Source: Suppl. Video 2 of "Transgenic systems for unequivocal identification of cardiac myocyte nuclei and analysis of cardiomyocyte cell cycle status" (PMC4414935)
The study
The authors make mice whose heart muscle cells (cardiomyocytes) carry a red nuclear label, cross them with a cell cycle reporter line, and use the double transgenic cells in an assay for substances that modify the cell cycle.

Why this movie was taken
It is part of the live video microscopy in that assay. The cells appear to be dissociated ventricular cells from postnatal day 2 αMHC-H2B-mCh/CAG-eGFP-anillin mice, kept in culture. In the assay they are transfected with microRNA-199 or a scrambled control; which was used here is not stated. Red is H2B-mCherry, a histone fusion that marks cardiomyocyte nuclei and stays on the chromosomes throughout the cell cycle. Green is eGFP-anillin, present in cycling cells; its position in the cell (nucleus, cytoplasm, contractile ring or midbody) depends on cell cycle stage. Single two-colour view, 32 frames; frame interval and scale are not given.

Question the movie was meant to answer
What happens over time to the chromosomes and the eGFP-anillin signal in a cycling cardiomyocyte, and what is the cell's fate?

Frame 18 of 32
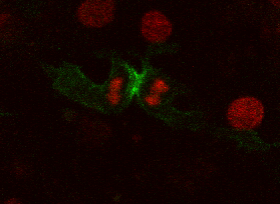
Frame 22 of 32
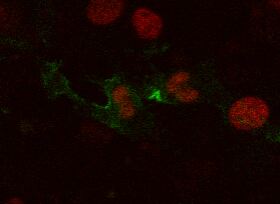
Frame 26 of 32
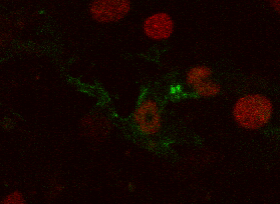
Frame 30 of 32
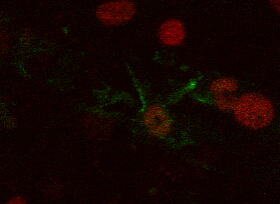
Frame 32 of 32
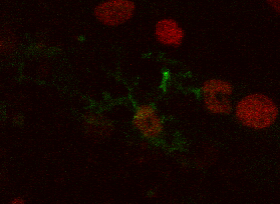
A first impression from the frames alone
A remnant of a mother-cell process above the cleavage plane may be a third anchor pulling the midbody. Seen: in frames 13-15 the mother has a process reaching toward the upper-right nucleus. As the furrow closes (frames 17-20) its end remains as a faint reticular anillin patch apart from both cell bodies. A faint strand seems to run from it toward the midbody region in frames 19-22. The patch persists to frame 32, when the midbody-like rod stands upright and points toward it, having moved away from the right nucleus. Inference: the process lay almost at the division plane, so it may have stayed attached to the intercellular bridge or to one daughter's edge near it. Its tension could explain the rod movement that recoil after a left-side cut does not. A three-way attached bridge would differ from the usual picture of a midbody pulled only by two daughters. The notes do not discuss this patch.

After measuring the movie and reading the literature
A leftover cell arm beside the dividing bridge
In one dividing heart muscle cell, the end of an arm lying next to the cleavage plane stayed behind as a faint net, at first joined by a thin strand to the dividing cells, but nothing in the movie shows that it pulled the bridge between the daughters.

The pulling claim cannot be tested here: there is no membrane marker, z-stack or ablation, and the evidence is one cell, one division. What the movie does show is a remnant. Before anillin leaves the nucleus the site below the upper-right cardiomyocyte nucleus is dark. Then a mother-cell process lights up there, and its tip persists as a faint net after the furrow closes, to the last frame. It stays at a roughly constant offset from the neighbouring nucleus while the midbody wanders. An overlapping labelled neighbour is unlikely.

A strand joins the net to the dividing pair in frames 18-22. Against a second remnant used as internal control, the link is clear in frames 20-22 and again in 29-30, but not in 23-26 or 28. It meets the cell margin 14-22 pixels from the midbody centre in frames 18-25, first on the right-daughter side. So attachment to a daughter's edge near the furrow is supported; attachment to the midbody itself is not resolved.

Between frames 30 and 32 the midbody rod moves about 26 pixels left and slightly up. The heading, 159 degrees, lies between the patch (134) and directly away from the right nucleus (178); the largest step, 171, is 47 degrees off the patch. The patch does not move toward the rod, nor stay fixed: it shifts left and up too, further than field drift. That counts against a fixed anchor under tension and suggests some shared local movement. A bead between patch, rod and the right daughter's process moves left with the rod, but links equally well to the right process, so it may be that process retracting.

My own alternatives also have measurements against them. Straight recoil toward the left nucleus would go downward. The left daughter's upper edge lies in the right direction but its link to the rod is at control level at frame 30. The rod's link to the right foot weakens but never falls below its link to the left daughter, so a right-side cut is not shown. Tilting out of focus could explain the upright look. I leave the third anchor at 15 per cent.

Movie 4 has a similar reticular patch near the midbody; movies 3 and 4 are binucleations with no separated rod. The paper uses this movie as an example of division, and Fig. 8d appears to include the cell with the process unmarked. Persistent mitotic retraction fibres are known, as are bridge tubules and bridge tension. I found no mother process reported as a midbody tether in a limited search.

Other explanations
1) Third anchor pulling the midbody (first reader): about 15%. FOR: rod points at patch at frame 32; upward part of the move; bead shifts left with the rod; link 4 at frames 29-30 exceeds both controls. AGAINST: link at control level in frames 23-28; largest step 47 deg off the patch; the patch shifts left and up with the rod rather than toward it, so it is not acting as a fixed anchor or answering a pull; the bead links equally well to the right daughter's process; alignment in one frame. 2) Local movement of the whole neighbourhood (beating, or shifting cells): about 25% as a contributor; patch, bead and rod all move left in frames 30-32, the rod furthest. Whole-field drift alone is excluded (-1.9,-0.4 px). 3) Rod tilting in a single focal plane: about 20% as a contributor to its upright look; no z-stack. 4) Patch from an overlapping labelled neighbour: about 5%; the site is dark in frames 1-12. 5) Anillin-septin tubule from the bridge: about 5% for the patch, which precedes the bridge; about 15% for bead or midbody spikes.

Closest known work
Nearest: PMC7614879 (opened at passages): mitotic MCF10A cells stay tied to the substrate by retraction fibres that persist and guide daughter respreading. Same: mother extensions persisting through division. Left as new: only an example in a postnatal cardiomyocyte, with the remnant beside the cleavage plane and labelled by eGFP-anillin; the pull on the bridge is unproven. PMC3909275 (opened at passages): anillin-septin tubules extruded from the HeLa bridge and reabsorbed by a daughter; differs in arising from the bridge and being transient. PMC9730121 (opened at passages): daughters pull on the bridge, severed bridges recoil, influence of neighbours on midbody positioning under study; no mother-process anchor found in the passages read. PMC5823655 (abstract in search only): tension-induced abscission in fibroblasts.

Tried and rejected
Straight-line strand test: too strict for a curved strand (control level at frames 22, 27, 30). Best-path test with empty-field null: too lenient, so a second remnant was used as internal control and removed the claim for frames 23-28. Fall in midbody-patch distance to about 20 px at frames 31-32: rejected as evidence, since the patch window then includes the bead. Idea that the left daughter's spread upper edge pulls the rod: direction fits, link does not at frame 30. Idea of a clean right-side cut: not shown. Right-nucleus tracking merged with a neighbour at frames 29-31, so its frame-28 position was carried forward. Bead and landmark positions in a check were chosen by hand from detected peaks.

